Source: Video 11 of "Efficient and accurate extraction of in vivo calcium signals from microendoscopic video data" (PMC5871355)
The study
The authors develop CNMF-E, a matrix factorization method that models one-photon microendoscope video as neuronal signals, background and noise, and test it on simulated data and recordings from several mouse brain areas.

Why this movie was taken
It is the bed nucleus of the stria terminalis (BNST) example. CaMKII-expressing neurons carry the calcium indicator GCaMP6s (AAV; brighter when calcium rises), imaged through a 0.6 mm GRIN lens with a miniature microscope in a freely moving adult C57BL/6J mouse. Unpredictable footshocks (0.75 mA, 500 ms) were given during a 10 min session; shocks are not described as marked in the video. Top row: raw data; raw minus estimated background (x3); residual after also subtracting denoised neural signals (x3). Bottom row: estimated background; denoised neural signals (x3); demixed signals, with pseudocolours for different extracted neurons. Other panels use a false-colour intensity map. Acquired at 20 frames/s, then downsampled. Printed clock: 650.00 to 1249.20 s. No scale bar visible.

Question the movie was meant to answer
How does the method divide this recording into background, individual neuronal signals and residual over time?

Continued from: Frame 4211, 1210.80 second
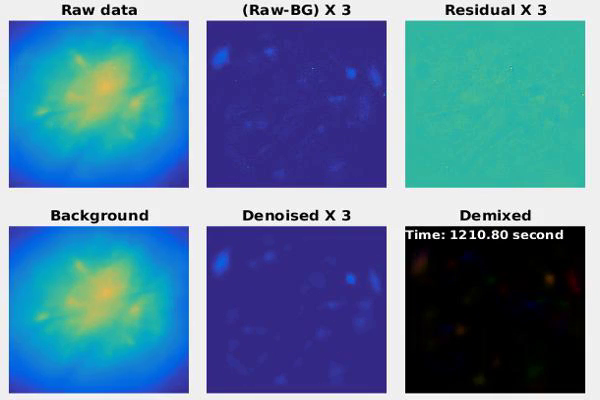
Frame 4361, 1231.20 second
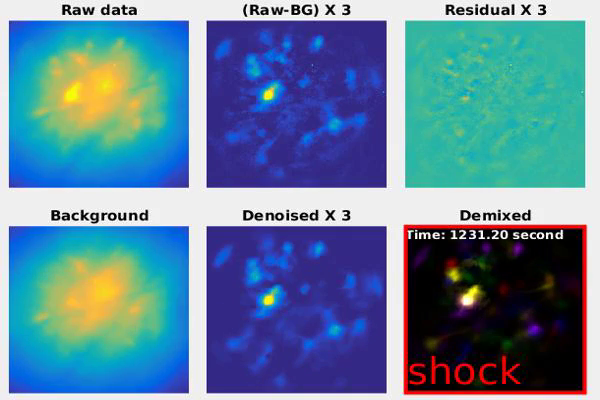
The BNST fires sparsely for about 17 s, then activity builds in one focus and becomes broad in the frame marked with a shock at 1231.2 s. The edge neurons fade by 1214 s, and the isolated soma near the field edge lights up at 1217 s, dims by 1225 s and is bright again at 1227 s, which probably needs renewed spiking. Two other somata come up in turn, the second strongest at 1225 s.

That second soma flares to a very strong signal at 1229.2 s with neighbours and processes around it, about two seconds before the mark, and its changed demixed tint by 1230 s suggests that a second, overlapping neuron has joined in. At the shock many more cells carry calcium and the glow steps up while the edge soma dims, so recruitment is uneven. The wider step fits shock-driven pain and arousal input, but the brightest focus was already active and cannot be credited to it.

The glow stays low during sparse firing and surges with the ensemble, mostly as background. Residual mottling and paired patches near the brightest focus suggest movement plus imperfect fitting.

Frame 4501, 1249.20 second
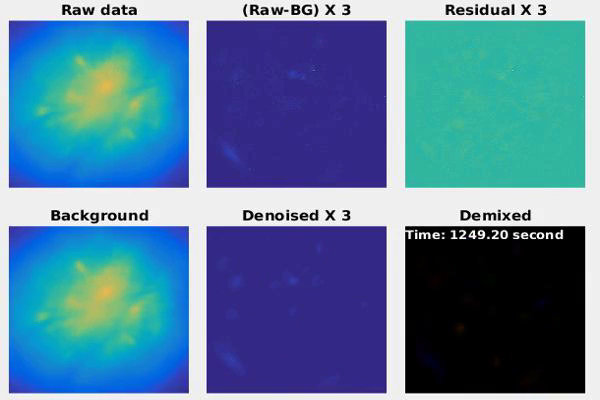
The BNST response to the shock narrows over about 16 s, from a broad ensemble to near-silence. At 1232.4 s many cells are still lit, but an elongated neuron across the field has already become intense beside the shock-time focus, which weakens from then on. By 1237.6 s most cells have dimmed, and that neuron and a touching partner with a long process dominate. The elongated neuron is dimmer at 1240.8 s but brightens again at 1242 s, when a third soma with a curved process and a few scattered cells also light up. This looks like a small new recruitment, so the elongated neuron probably spikes again rather than simply decaying. The partner has faded by 1244 s. Local recurrent or inhibitory circuits could shape this handover. Demixing keeps these cells separate throughout.

By 1249.2 s almost no neuron carries calcium, yet structured glow and compact bright spots remain in the background. This supports a steady baseline fluorescence beneath the pooled activity that fell with the ensemble. The residual loses its mottling by 1240.8 s, after a negative patch at the elongated neuron at 1237.6 s suggests brief overestimation of its signal.

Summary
The BNST's CaMKII-expressing neurons report recent spiking through GCaMP6s: calcium entry brightens a cell, and clearance dims it over seconds. The population alternates between sparse firing, in which single cells or small subsets take turns, and collective bursts lasting a few seconds. The isolated soma with its process is bright at 650 s and again at 1167 s, so the same cells recur across the recording.

Eleven shocks are marked, all within about 1.5 s of a multiple of 30 s: at 690, 720, 781, 841, 930, 960, 1021, 1111, 1140, 1200 and 1231 s. Eight coincide with broad recruitment of overlapping ensembles, strongest at 1200 s. The 720 s shock recruits mainly one soma, the 841 s shock draws no visible response, and the 930 s shock arrives as a burst is already fading. Unmarked bursts are of two kinds. Those at 751, 871 and 900 s look like shock responses in onset, place and timing; others, such as 704, 878, 927 and 1055 s, recruit different cells. Shocks therefore probably recruit the BNST but are not its only drive. Diffuse glow, probably pooled neuropil and out-of-focus calcium over baseline fluorescence, rises with the population. By 1249 s mainly the baseline remains.

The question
The movie answers this clearly for the visible division, but only partly for its accuracy, because it contains no independent ground truth. Background takes most of the light: the baseline structure, which is almost all that remains at 1249 s, plus the glow that swells with bursts. Neuronal signals take focal somata and attached processes. At 990 s a soma bright in the raw data is largely excluded from background and separated from its touching neighbour, and at 1167 s one source includes a soma and its long process. The residual is nearly flat when activity is sparse (689, 1249 s), but gains mottling and patches at bursts and shocks (878, 1200 s), suggesting missed activity, movement and imperfect fitting. It also singles out that same 990 s soma, positive at 720 s and negative near 1138 and 1157 s, so even an extracted cell's signal is not always apportioned correctly.

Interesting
1. The bursts at 751, 871 and 900 s carry no mark, yet each starts within about a second on the 30 s grid and resembles the eight broad shock responses (mean spatial correlation about 0.5) as closely as those resemble each other (0.3 to 0.45); other unmarked bursts score 0.1 to 0.2. Three marked shocks (720, 841, 930 s) show no such pattern. Some marks may be misplaced, or the mouse may respond to expected times. The resemblance is clear; the cause is not. Check the marks against the shock generator's log.

2. Activity already rises one to four seconds before the marks at 930, 960, 1021, 1200 and 1231 s. This could be anticipation, movement or chance, since bursts are frequent, or a late mark. My confidence is low. Align traces with exact shock times and behaviour, and compare fixed with random intervals and sessions without shocks.

3. At 1168 s a long process nearly vanishes while its soma stays lit, which could mean faster calcium clearance in the dendrite. My confidence is low, because rising background may have absorbed it and the model gives each cell a fixed shape. Two-photon imaging of soma and dendrite, with each fitted separately, would test it.

